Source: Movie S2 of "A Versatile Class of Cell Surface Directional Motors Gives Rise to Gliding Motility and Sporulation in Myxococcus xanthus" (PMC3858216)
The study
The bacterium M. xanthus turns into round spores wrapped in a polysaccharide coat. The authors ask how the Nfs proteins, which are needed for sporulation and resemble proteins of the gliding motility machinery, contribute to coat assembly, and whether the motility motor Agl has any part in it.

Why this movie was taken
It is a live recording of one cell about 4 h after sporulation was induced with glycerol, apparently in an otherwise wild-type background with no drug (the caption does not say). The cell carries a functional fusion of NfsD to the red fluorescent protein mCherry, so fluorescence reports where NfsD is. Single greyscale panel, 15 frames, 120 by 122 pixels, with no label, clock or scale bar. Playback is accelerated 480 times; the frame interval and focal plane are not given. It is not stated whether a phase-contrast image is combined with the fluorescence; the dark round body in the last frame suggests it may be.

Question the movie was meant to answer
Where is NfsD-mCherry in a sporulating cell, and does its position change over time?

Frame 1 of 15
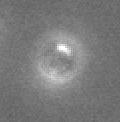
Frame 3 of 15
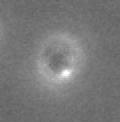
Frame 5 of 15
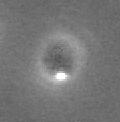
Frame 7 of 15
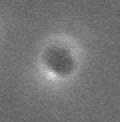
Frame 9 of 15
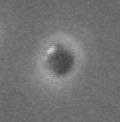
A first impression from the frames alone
NfsD circles a nearly round cell in one direction for more than a full turn. The cluster is followed clockwise for about 420° with no visible reversal, and the arc in frame 2 fills the gap in the fastest step. Free diffusion would rarely hold one direction this long. The rounded cell shows no poles, so something else must set and keep the direction: inherited polarity, a closed helical track, or a motor that rarely reverses. Nfs proteins resemble the gliding machinery, so transport by Agl is a plausible inference. The movie does not identify the motor, and whole-spore turning could look the same.

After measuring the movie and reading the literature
Coat-building protein circles the forming spore one way
In one recorded cell, a patch of the coat-assembly protein NfsD goes clockwise around the nearly round spore for a little over one turn, which is the directed, motor-driven orbiting that the source paper itself reports with this movie.

What could not be tested comes first. S2 has no fixed landmark, no stated frame interval and too coarse sampling to prove that one cluster made the whole journey; no agl or exoA movie is supplied.

Within those limits the first reader saw correctly. In this one cell the brightest NfsD-mCherry cluster moves clockwise in 13 of 13 steps, 427 degrees in all. Comparing whole rim profiles, without choosing a cluster, gives 13 of 13 clockwise and 402 degrees. Peaks are tens of times the noise; bleaching and brief saturation do not explain a march round the rim.

Two joins are weaker. Frame 2 is a long arc, and frame 8 holds a new spot plus a residue where the cluster had been; an earlier tracker followed that residue. Clockwise still fits best at both, but less decisively, and reversing either would reduce the net turn to 67 degrees. Leaving both out keeps 213 degrees, 10 of 10 steps clockwise. One-way travel is secure; a full turn by a single cluster is likely.

Elsewhere, the S4 cluster goes about 180 degrees the other way, 5 of 5 steps, while that cell's long axis stays at 33-38 degrees, arguing against in-plane spore turning. In S3 the focus is fixed under CCCP, though its motion before arrest was too dim to score. If the interval is 3 min, inferred from S3 and Fig 4E, and the radius about 1 micrometre, mean speed is about 0.2 micrometres per minute, within the paper's range.

The paper already reports this: orbital trajectories citing S2, tracking up to a full circumference, directed MSD, arrest by CCCP and in aglQ, persistence under A22. Its A22 cell makes, by eye, about one turn too.

The mechanism is not visible in S2. Transport by Agl, the reader's inference, is supported by the paper's mutants. The reader's three direction-keepers are not: inherited polarity is untested, an MreB track is unlikely, and a rarely reversing motor is insufficient, because clusters lacking Exo reverse often though Agl works. The authors propose that deposited Exo acts as guide or ratchet; loss of direction is shown, the ratchet is inference, and smaller clusters in exoA leave an indirect effect possible.

Verdict: real, and the reported result of this movie. What remains is a slightly longer run, an uneven pace and opposite senses in one cell each.

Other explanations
1. Whole spore turning: about 5%. Needs a landmark in S2: could not be run (round body, outline distorted by the cluster). Against: in 1 of 1 S4 cell the long axis stays at 33-38 deg while NfsD moves from -101 to 81 deg; two beads on one spore move independently; aglQ and CCCP arrest. S4 excludes in-plane turning only.
2. Free diffusion: under 2%. With the paper's D, an assumed 3 min interval and about 1 um radius, 13 steps give 50-62 deg rms.
3. Hand-over between clusters at one join or more: about 25%. For: two peaks in frame 8, a second patch in frame 1, and other cells with more than one NfsD focus (Fig 6E, S8). Against: smooth single-peak run in frames 8-14 and clockwise best shift at both joins. Shorter sampling is needed; cannot be run.
4. Inherited polarity (MglA/MglB): about 10%, not tested in the paper as read. A review reports MglB clusters moving randomly in the spherical phase of germination, a different stage.
5. MreB-based track: about 5%; rotation continues after A22 in the 1 cell shown. A closed track of other material is not excluded.
6. A motor that by itself rarely reverses: about 10%; with Agl present but no Exo, foci reverse often.

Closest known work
PMC3858216 (opened): same movie, same phenomenon; differs only in stating up to one circumference rather than about 1.2 turns. PMC3858215 (opened): news piece; same transport model and an image of Nfs positions over time. PMC5349195 (opened): review; Agl-driven directed Nfs movement in spores, helical paths in gliding rods. PMC8144978 (opened): review; gliding machinery distributes spore-coat polysaccharide; MglB clusters move randomly in germinating spheres; no NfsD tracking in passages read. PMC9120999 (abstract only): helical gliding motors in rods. Left as new: only the longer run in one cell and its uneven pace.

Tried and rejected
Could not be run: fixed landmark in S2, finer sampling, agl or exoA movies. Cell outline as landmark in S2: segmentation failed in frames 1-8 and was bent by the cluster in 9-15. Lower-left glow as a fixed landmark: the halo has its own 45/225 deg asymmetry. S3 orientation: unstable (4-112 deg). S3 before arrest: my maximum goes 111, -80, 36 deg, and frame 2 disagrees with the paper's arrowhead at the top in Fig 4E; several dim patches, so no direction claimed. S3 frame 15 at -111 deg is a false peak, the dim focus being visible near its old place. Frame 15 of S2 (31 grey levels, diffuse) left out of the track, though its best shift is also clockwise (-30 deg). Literature searches for later tracking of NfsD direction or polarity in sporulating cells found none.

